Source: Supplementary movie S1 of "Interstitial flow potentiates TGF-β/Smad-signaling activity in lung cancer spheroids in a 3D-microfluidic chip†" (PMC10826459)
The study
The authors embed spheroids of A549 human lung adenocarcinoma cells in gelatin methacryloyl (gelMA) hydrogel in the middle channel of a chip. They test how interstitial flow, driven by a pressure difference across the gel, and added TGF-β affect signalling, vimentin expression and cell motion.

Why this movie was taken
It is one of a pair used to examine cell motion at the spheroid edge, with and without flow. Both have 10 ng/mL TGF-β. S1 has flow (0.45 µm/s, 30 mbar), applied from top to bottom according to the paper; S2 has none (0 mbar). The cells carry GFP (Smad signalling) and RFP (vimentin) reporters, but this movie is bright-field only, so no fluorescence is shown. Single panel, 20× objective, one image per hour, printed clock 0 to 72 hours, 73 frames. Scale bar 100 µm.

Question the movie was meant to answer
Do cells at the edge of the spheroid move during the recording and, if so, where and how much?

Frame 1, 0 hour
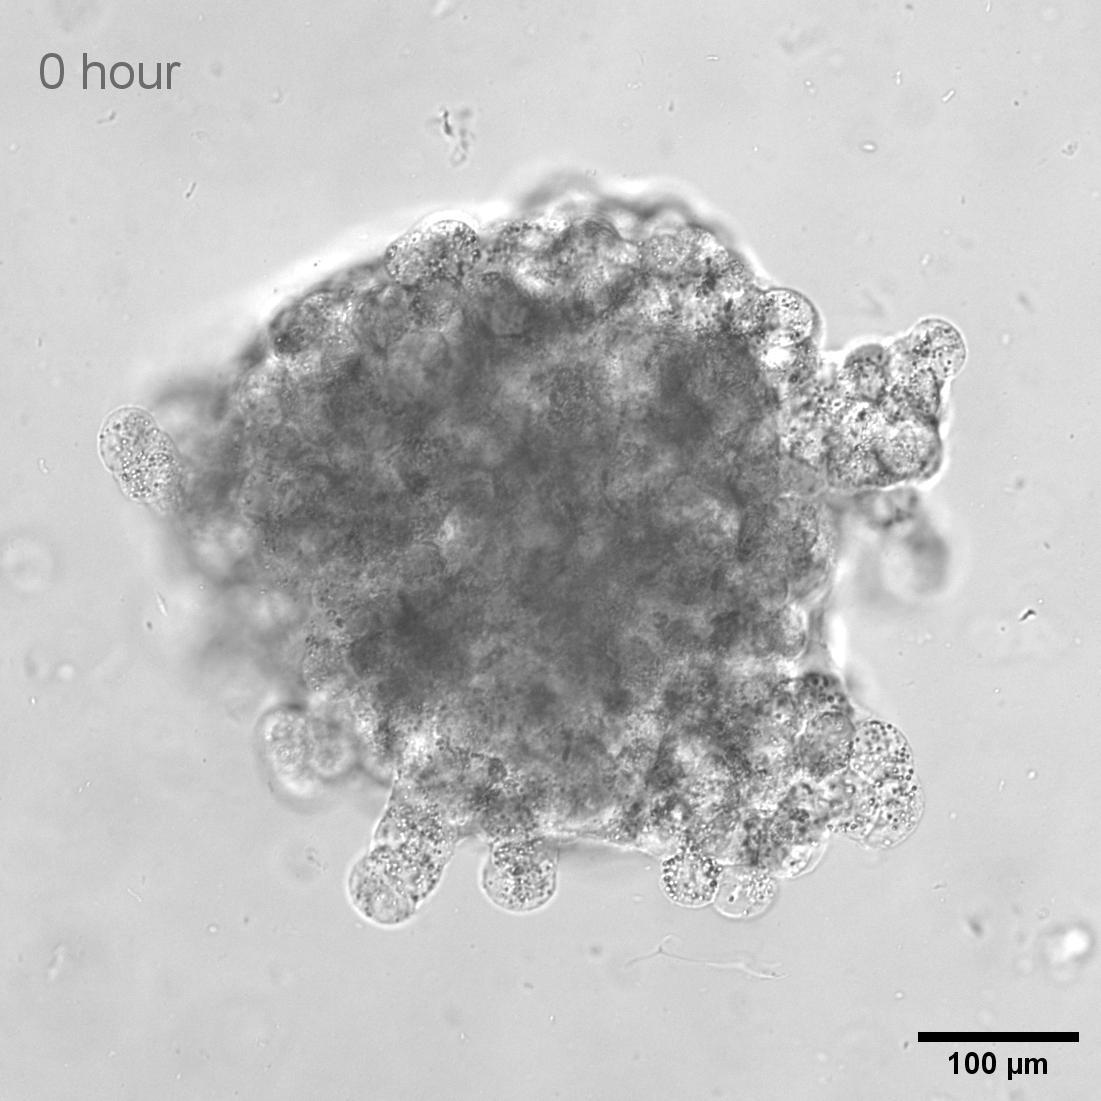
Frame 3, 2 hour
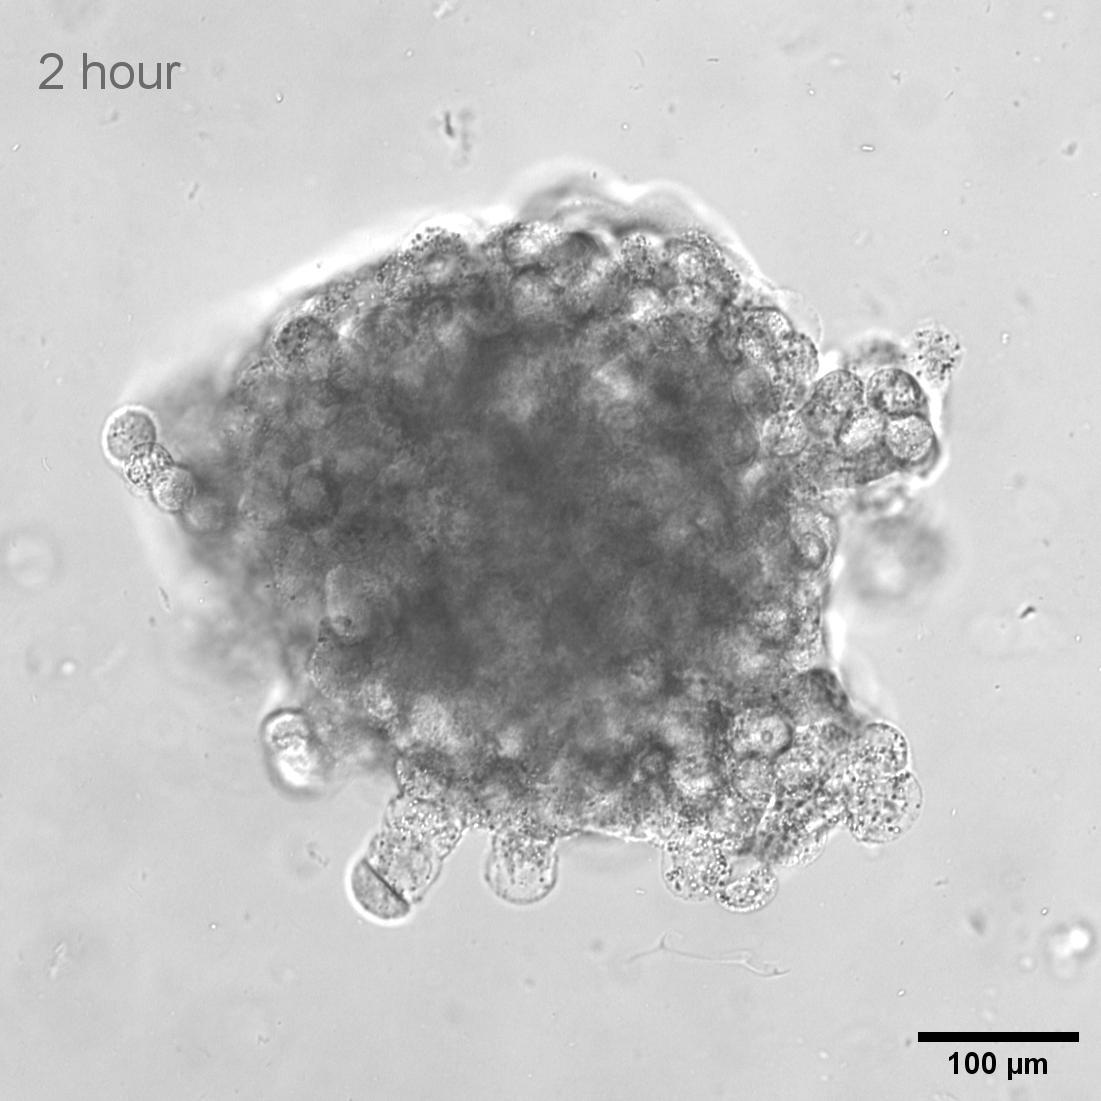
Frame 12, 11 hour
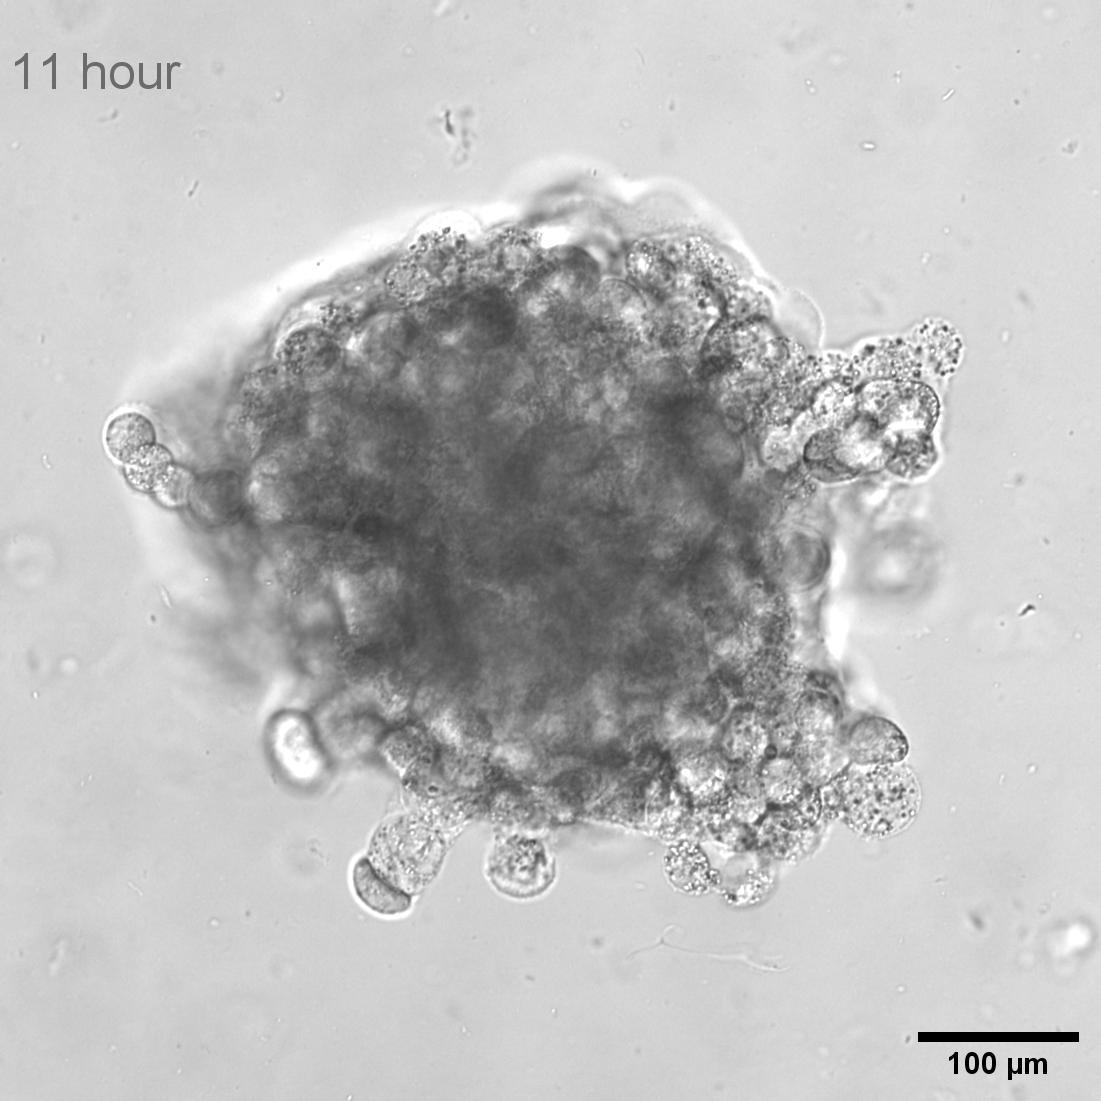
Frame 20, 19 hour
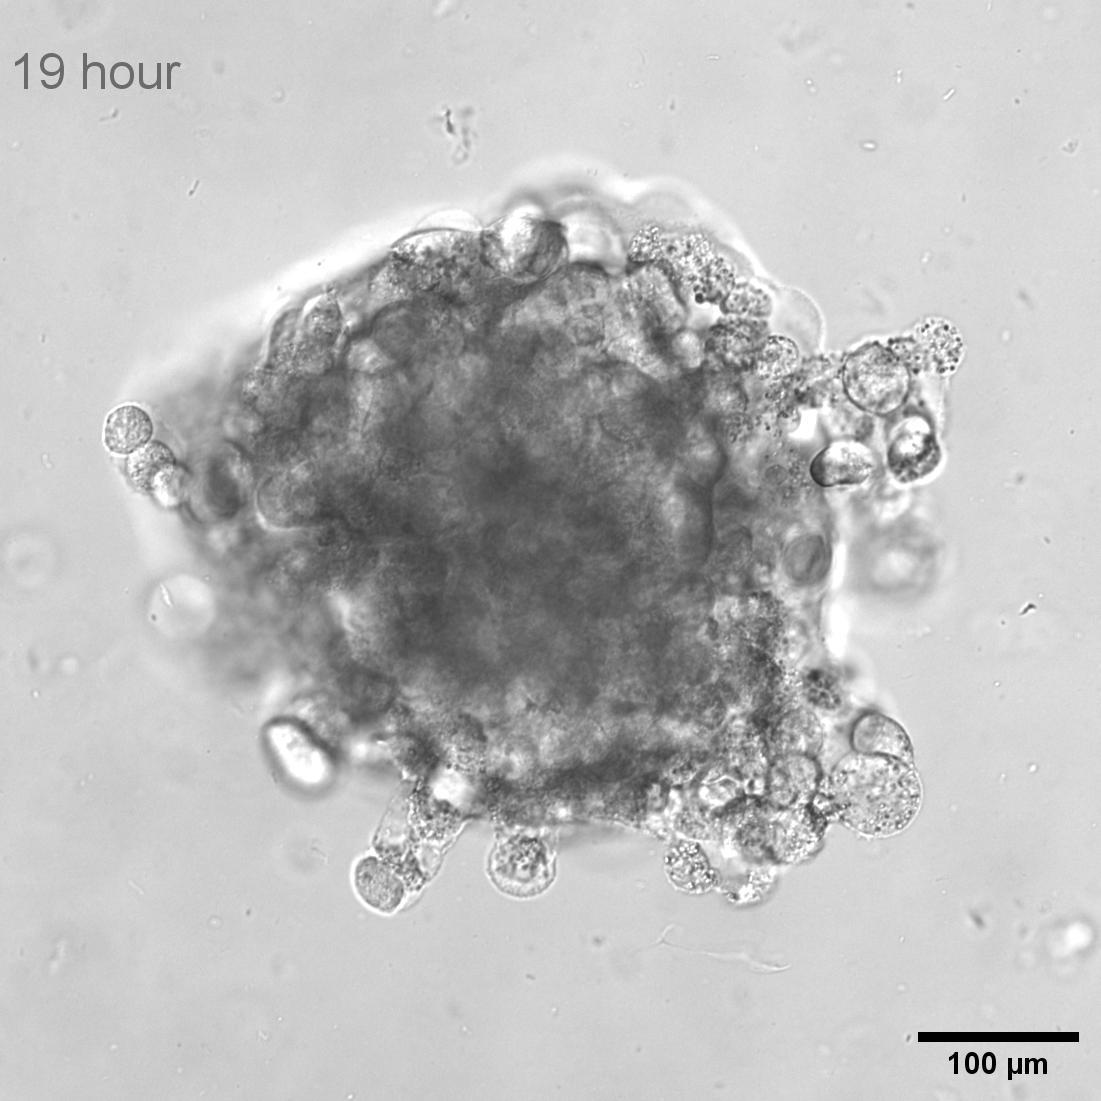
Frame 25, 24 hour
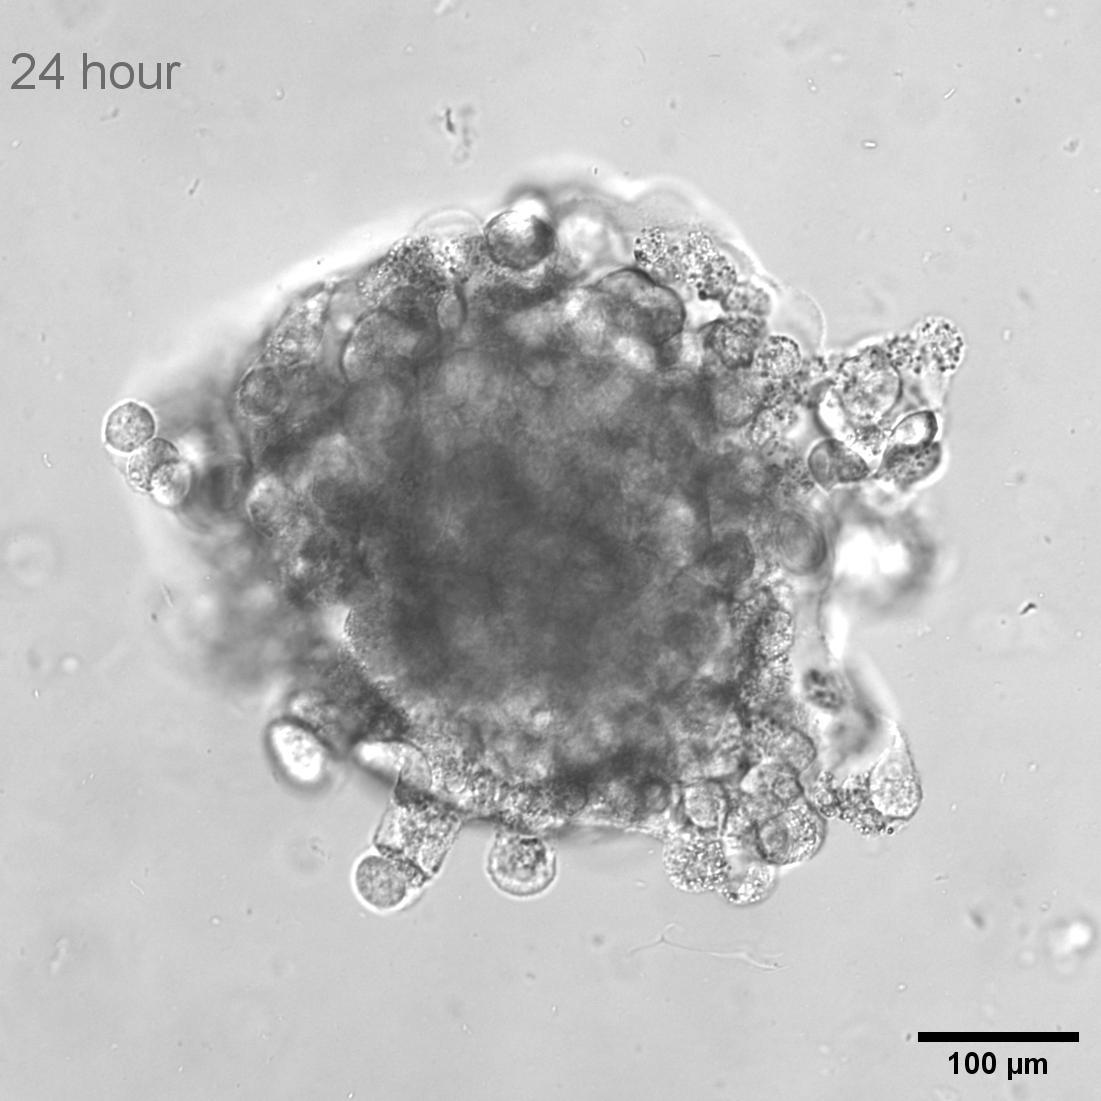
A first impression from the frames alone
Emptied gel pockets keep the cell's outline and are reused, even after more than a day. Seen: the upper dome takes the outline of a cell that filled it at 0 h, stays clear and is re-entered at 38-39 h. The column's cap empties by about 30 µm at 61-64 h and refills to the old tip by 65 h. Inference: gelMA was moulded around loose cells at embedding and behaves elastically with little closure, so edge motion is mostly shuttling in ready-made cavities. Apparent protrusion in such assays could then be refilling rather than invasion.

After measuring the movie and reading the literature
Cells refill gel pockets they had left
At a few places on the edge of a gel-embedded lung cancer clump, cells draw back and leave clear, cell-shaped hollows, one of them open for about 37 hours, which cells later fill again, so some apparent outward growth is re-occupation of old space.

What cannot be tested here comes first: no stain shows that the clear spaces are free of cell, no label shows that their walls are gel, and nothing was filmed before 0 h. The pictures show emptying and refilling; the moulding is inferred.

Five places were followed, chosen because they showed it: four in the main movie and one in its no-flow partner. The clearest is the upper dome. A granular cell fills it at 0 h; an hour later the cell has drawn back, leaving a clear dome with a thin rim. The rim stays near the old cell border, mostly within 2-3 µm, until 37 h, and texture inside falls from 21 to about 4, though not to the 1 of bare gel. At 38-39 h a smoother cell pushes in and by 40-43 h occupies most of it. Part then clears again, and the final edge lies about 8 µm inside the first. Only this pocket stayed open for more than a day.

At the lower column, cells retreat about 30 µm between 60 and 64 h and leave a clear cap whose rim hardly moves. It is full again at 65-66 h, but brightness, position and gel all jump between 64 and 65 h, so the speed of refilling is uncertain. The left bud and corner were judged by eye. In the no-flow movie, cells pull back about 13 µm by 6 h and return by about 18 h, so flow is not required.

The likeliest reading is contraction away from, and return to, a cavity in crosslinked gel. A dying cell's bleb should not hold one shape for 37 h and then admit another cell; focus cannot explain gradual retreat with rim and cells both visible.

Several measurements go against the stronger claim. The column outline is about 15 µm shorter at 64 h than at 0 h, and its neighbour moves in by about 19 µm without ever leaving a clear cap. By 72 h, 3.2% of area lies outside the first outline, 1.55% by more than 5 µm and up to 28 µm. Much of that is blurred, but invasion is not excluded. 'Mostly shuttling' is therefore unproven.

The paper maps edge motion as pixel variation and links it to invasion; it does not mention pockets in what I read. The nearest paper opened shows cancer cells opening lasting channels in plastic gels and migrating through them. What remains new is cell-sized pockets at a spheroid's edge in gelMA, refilled hours to a day and a half later: a new case of a known kind, and a caution for scoring protrusion.

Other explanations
1. Blebs or ghosts of dying cells. For: granular, swollen cells at 0 h; residual texture in the dome; thin clear crescents at 41-47 h. Against: one shape for about 37 h, at the former cell border, entered by another cell. About 10% for the dome, 5% for the cap.
2. Focus change (best-contrast autofocus). For: imaging changes at 0-1 h and 64-65 h, the first emptying of the dome and the refilling of the cap respectively. Against: cap emptying (60-63 h) and dome re-entry (37-41 h) are gradual, with rim and cells visible together. Under 5% for the phenomenon; about 25-30% that the 65 h refill timing is distorted.
3. Proteolytic digging. For: A549 cells may digest gelatin; small areas appear beyond the first outline. Not tested; about 20% as origin of the pockets before 0 h.
4. Flow-driven pockets. Against: a pocket in the 0 mbar movie. About 5% as a required cause; an effect of flow on their number is untested (one movie each).
5. The 64-65 h event: traction release, handling or a pressure change; unresolved.

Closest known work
PMC6175826 (opened, passages), the nearest opened: cancer cells in plastic nanoporous gels open lasting channels that persist after protrusions retract and even after cell lysis, and cells migrate through them. Same: persistent space in gel later used by cells. Differs: micron-wide channels opened by invadopodia of single cells in plastic gel, not cell-sized pockets at a spheroid edge in gelMA. What remains as new is only this setting and the refilling after up to about 37 h in one pocket.
Abstract openings only, not opened: PMC9110550 (invasion through ready-made collagen channels); PMC10980809 (built-in interfaces guide migration); PMC12344701 (hot-cured gelMA almost completely elastic, cold-cured viscoelastic); PMC7295764 (tumour spheroids in collagen under interstitial flow).
Seven searches returned no report of spheroid-edge cells leaving and refilling gel pockets; searches cover titles and abstracts only, so a description inside a paper would be missed.

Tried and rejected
Rim template matching failed (NCC 0.2-0.75). Circle fits were unstable except at 28-34 h, and the script crashed before its texture step. The automatic cell-edge detector often caught the dome's rim rather than the cell, so dome refilling rests on images and box texture, not on that trace; a second dome line was contaminated by stray specks. The dome box turns textured at 37 h, about an hour before entry is clear by eye. Top-only drift correction is inadequate below: the scratch moved up 8-10 px in 16-24 h while upper specks moved 0-2 px. The 'BRspecs' box fell on the scale bar and was discarded. The S2 scale-bar count failed (39 px); S2 lengths assume about 0.625 µm/px read from the sheet and have no drift correction. Full-outline segmentation includes halos and one plane, so it does not prove absence of invasion.

